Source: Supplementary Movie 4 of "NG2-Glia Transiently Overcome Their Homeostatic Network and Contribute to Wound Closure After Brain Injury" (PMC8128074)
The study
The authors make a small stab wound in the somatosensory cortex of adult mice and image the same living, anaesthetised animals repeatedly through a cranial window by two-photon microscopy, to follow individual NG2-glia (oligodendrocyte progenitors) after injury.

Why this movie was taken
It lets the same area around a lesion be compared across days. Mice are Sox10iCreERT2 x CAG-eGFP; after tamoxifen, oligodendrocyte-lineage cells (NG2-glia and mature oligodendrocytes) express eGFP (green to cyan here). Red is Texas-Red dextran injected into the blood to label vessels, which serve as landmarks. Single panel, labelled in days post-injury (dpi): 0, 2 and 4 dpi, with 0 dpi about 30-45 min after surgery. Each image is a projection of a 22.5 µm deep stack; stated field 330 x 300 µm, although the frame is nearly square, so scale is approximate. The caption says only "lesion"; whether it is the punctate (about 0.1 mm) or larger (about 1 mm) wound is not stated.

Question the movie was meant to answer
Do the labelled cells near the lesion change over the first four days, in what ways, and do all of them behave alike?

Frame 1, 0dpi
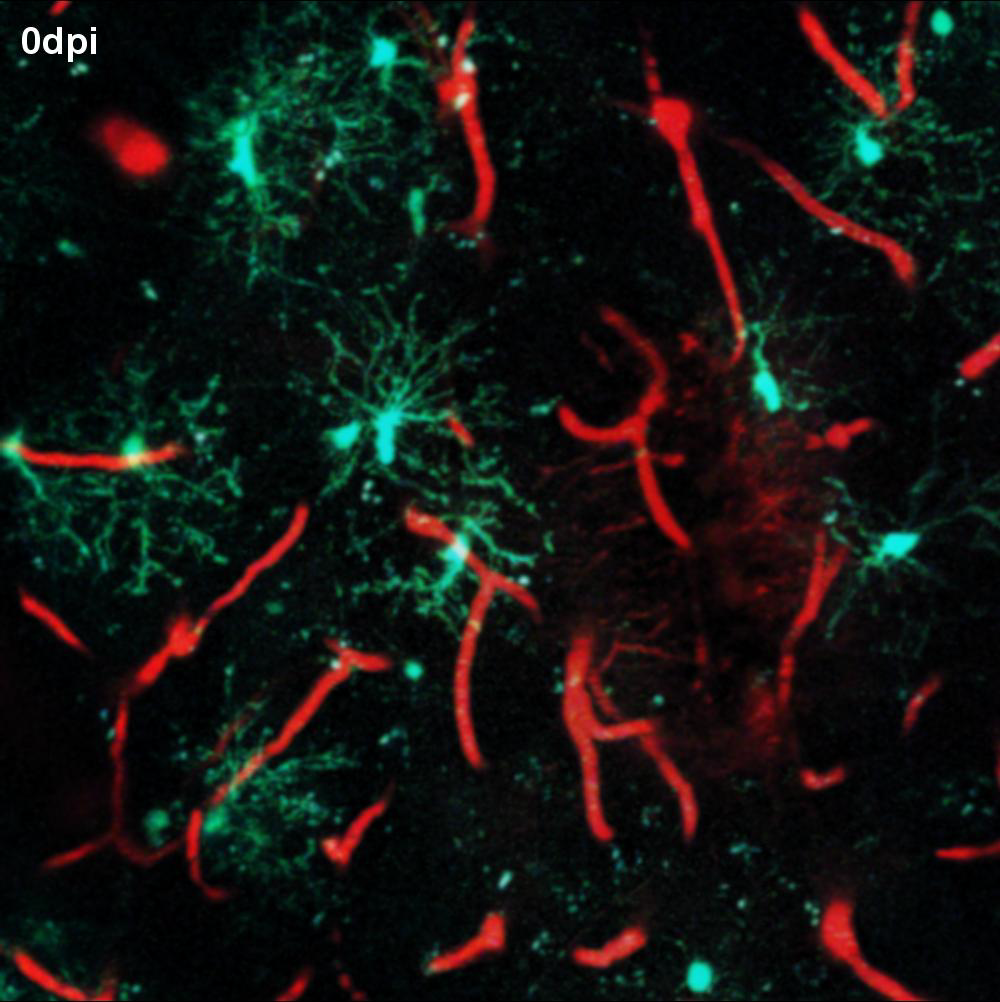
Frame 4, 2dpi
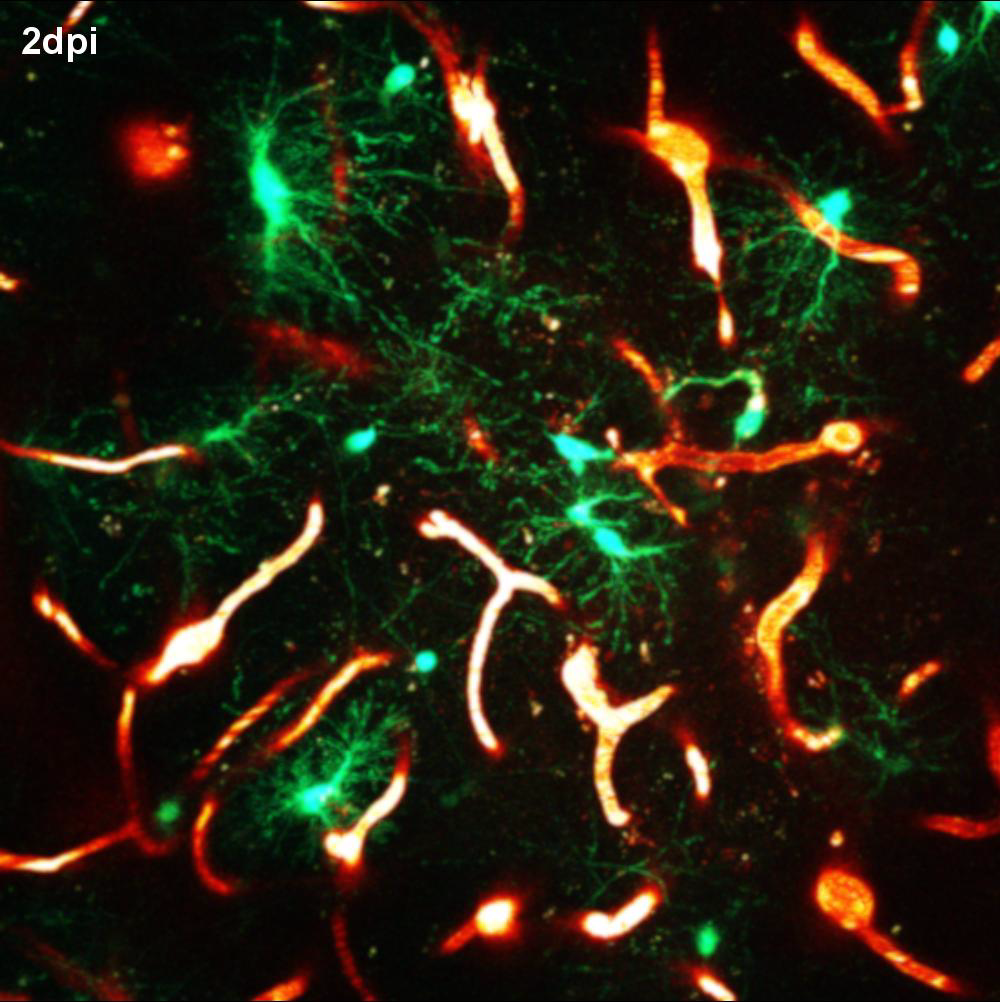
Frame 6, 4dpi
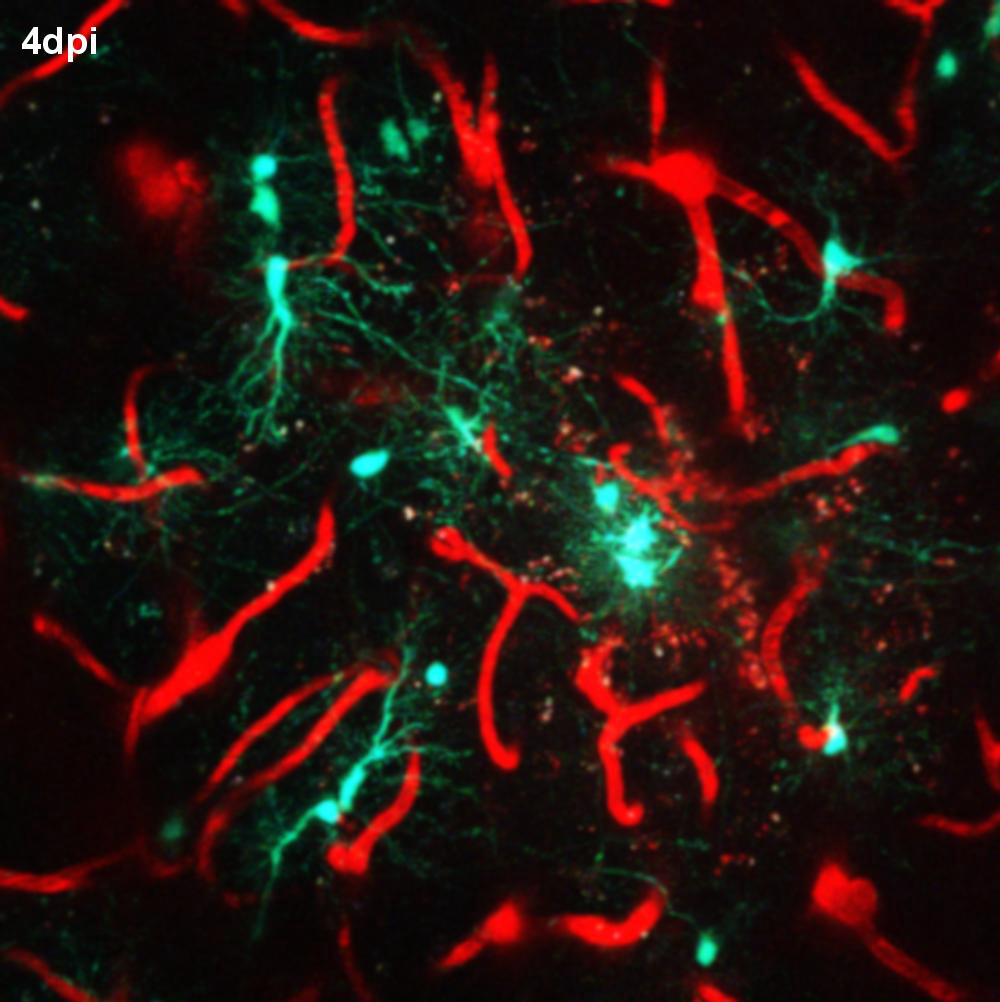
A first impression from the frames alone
The tissue itself closes in on the core, so part of the 'lesionward' cell movement may be passive. Frames: landmarks that should not migrate shift toward the lesion from several sides. By my rough reading, the bulbous vessel above the core moves down and the one at lower right moves up, reducing their vertical separation by about a tenth. The compact cell at upper right and the one at the bottom also converge. The T-shaped capillary left of the core and the capillary on its right come closer. Landmark pairs on the same side keep their spacing (upper bulb to upper-right V vessel; upper-left vessel blob to far-left capillary), which argues against a simple zoom change. Inference: the wound cavity collapses or acute swelling resolves, dragging cells inward by roughly 5-20 µm. The upper-right NG2-glia stays at nearly the same place on its capillary between 2 and 4 dpi, so much of that later shift may be carriage by tissue. The moves of the lower-left and left-of-core cells exceed local landmark drift, so active migration remains likely there. Stage tilt or depth mismatch could mimic part of the effect.

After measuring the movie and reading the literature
Brain tissue itself draws in around the wound
In one imaged field, blood vessels and stationary cells around a tiny stab wound move closer together over four days, so part of some cells' apparent movement toward the wound is carriage by the tissue, a problem the authors recognised and corrected by warping the images into register.

Two limits come first. There is no uninjured movie and no raw 3D stack, so whether the wound causes the shrinkage, and how, is untested. And the evidence is one field plus a weaker second one.

Within those limits, the first reader's observation holds. Around this small stab, 20 of 22 landmarks (vessel points and compact, stationary cells) shift toward the core by day 2, and 20 of 22 by day 4; no other trial centre of 81 gathers them better. Height across the field falls by about 5% and then 9%, width by about 1.5% and 3%. Automatic image matching gives similar day-4 values. Pairs that straddle the core close more than same-side pairs at day 4, but only just beyond sampling error, and not resolvably at day 2. So the reader's contrast is right in direction but too strong: same-side pairs often shrink too, and the contraction is directional rather than a clean radial pucker.

A display fault is unlikely to explain everything. The day-0 image matches the authors' own day-0 view in Movie 5 by one scale and rotation, within 3 pixels, while later days do not. Yet an affine stretch fits nearly as well as anything, so some scaling between panels cannot be excluded. Movie 8 shows inward shift within about 200 um at day 2, but two right-hand sectors show none.

Does this undermine migration? Only partly. After non-rigid registration the arrowed oligodendrocytes overlap while NG2-glia still move. In the two cells followed over both intervals, positions read by eye, the lower-left one moves mainly actively (81 of 103 pixels remain for days 0-2); the upper-right one keeps 47 of 65, then 30 of 57, so about half of its later shift is carriage. Its identity across days is not fully secure.

The authors already knew the problem. They name tissue contraction and swelling, warp stacks using vessels, and warn that uncorrected migration "might be spurious". The opened figures, including Supplementary Fig. 5's velocities and Fig. 5's lesion sizes, plot no tissue displacement. My searches found no closer measurement.

What remains is a modest number: by day 4, 10 of 22 landmarks were carried more than about 10 um, the paper's migration threshold between time points, but only 2 of 22 by day 2. Whether published counts were affected depends on registration details the passages I read do not give.

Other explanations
1. Window tilt or a different optical slice. Surely adds noise (vessels at upper left appear or fade). As the whole cause, about 9% foreshortening needs about 24 degrees, which a 22.5 um slab could not accommodate across this field (geometric inference). About 10%.

2. Scaling mismatch between panels. Fig. 1b-d bars look equal and pair ratios span 0.906-1.033, so one zoom factor fails. But an affine fit is the best simple model at 4 dpi (leave-one-out 20.6 px; rigid 36.8; rigid+radial 21.4-28.0) and strain barely falls with distance, so anisotropic scaling for part of it is not excluded. About 10-15%.

3. Acute swelling resolving, rather than wound closure. The authors name tissue swelling. Shrinkage is present by 2 dpi and continues to 4 dpi. Fig. 5e shows control lesions falling from about 0.13 to 0.06 mm2 between 2 and 4 dpi in fixed sections, which fits closure but is a different preparation and wound measure. Not separable here; about 35% as dominant mechanism.

4. General shrinkage under the window, unrelated to the wound. Not testable without uninjured fields. Fig. S5e,f plot control velocity and distance of migrating cells, not tissue strain. About 10-15%.

5. All lesionward movement passive. Rejected for the cells measured: residual movement of 25-81 px per interval after registration, while arrowed oligodendrocytes overlap.

6. Vessel remodelling at the core. Possible for single vessels; compact somata away from the core agree.

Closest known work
PMC8128074 (source, opened): nearest known. Same field; names tissue contraction and swelling as confounds and corrects them non-rigidly. Left as new: inward direction, approximate size, and share of movement in 2 cells.

PMC9036719 (opened by keyword only): longitudinal two-photon and miniscope imaging of vessels after cortical injury; my keywords found no passage on tissue displacement.

PMC9367779 (opened by keyword only): CNS fibrotic scar review; fibroblasts contract wounds, scar has a role in closure; no measured cortical displacement found with my keywords.

PMC10333181 (not opened, search abstract): macrophages attract astrocytes to a spinal lesion centre; cell migration, not tissue strain.

PMC3267221 (not opened, search abstract): non-rigid correction of brain shift after tumour resection on MR images; similar problem at another scale.

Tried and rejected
Template matching alone: noisy near remodelled vessels (median residual 12-16 px from frame 1), kept as a cross-check. Clean radial closure: not supported over an affine fit at 4 dpi. Across-core excess at 2 dpi: interval includes zero. Thin-plate prediction of passive shift at each soma: too imprecise (leave-one-out median 9.6 and 19.5 px), and it disagreed with Movie 5 for 0-2 dpi, predicting almost no carriage of the upper-right cell (2 px; residual 66 against 47 px registered). Side lead, untested: Movie 5's thicker 0 dpi projection shows a second, dimmer soma close to where the upper-right NG2-glia lies at 2 dpi, so that cell's identity across days is less certain. Not possible here: raw 3D registration, uninjured controls.

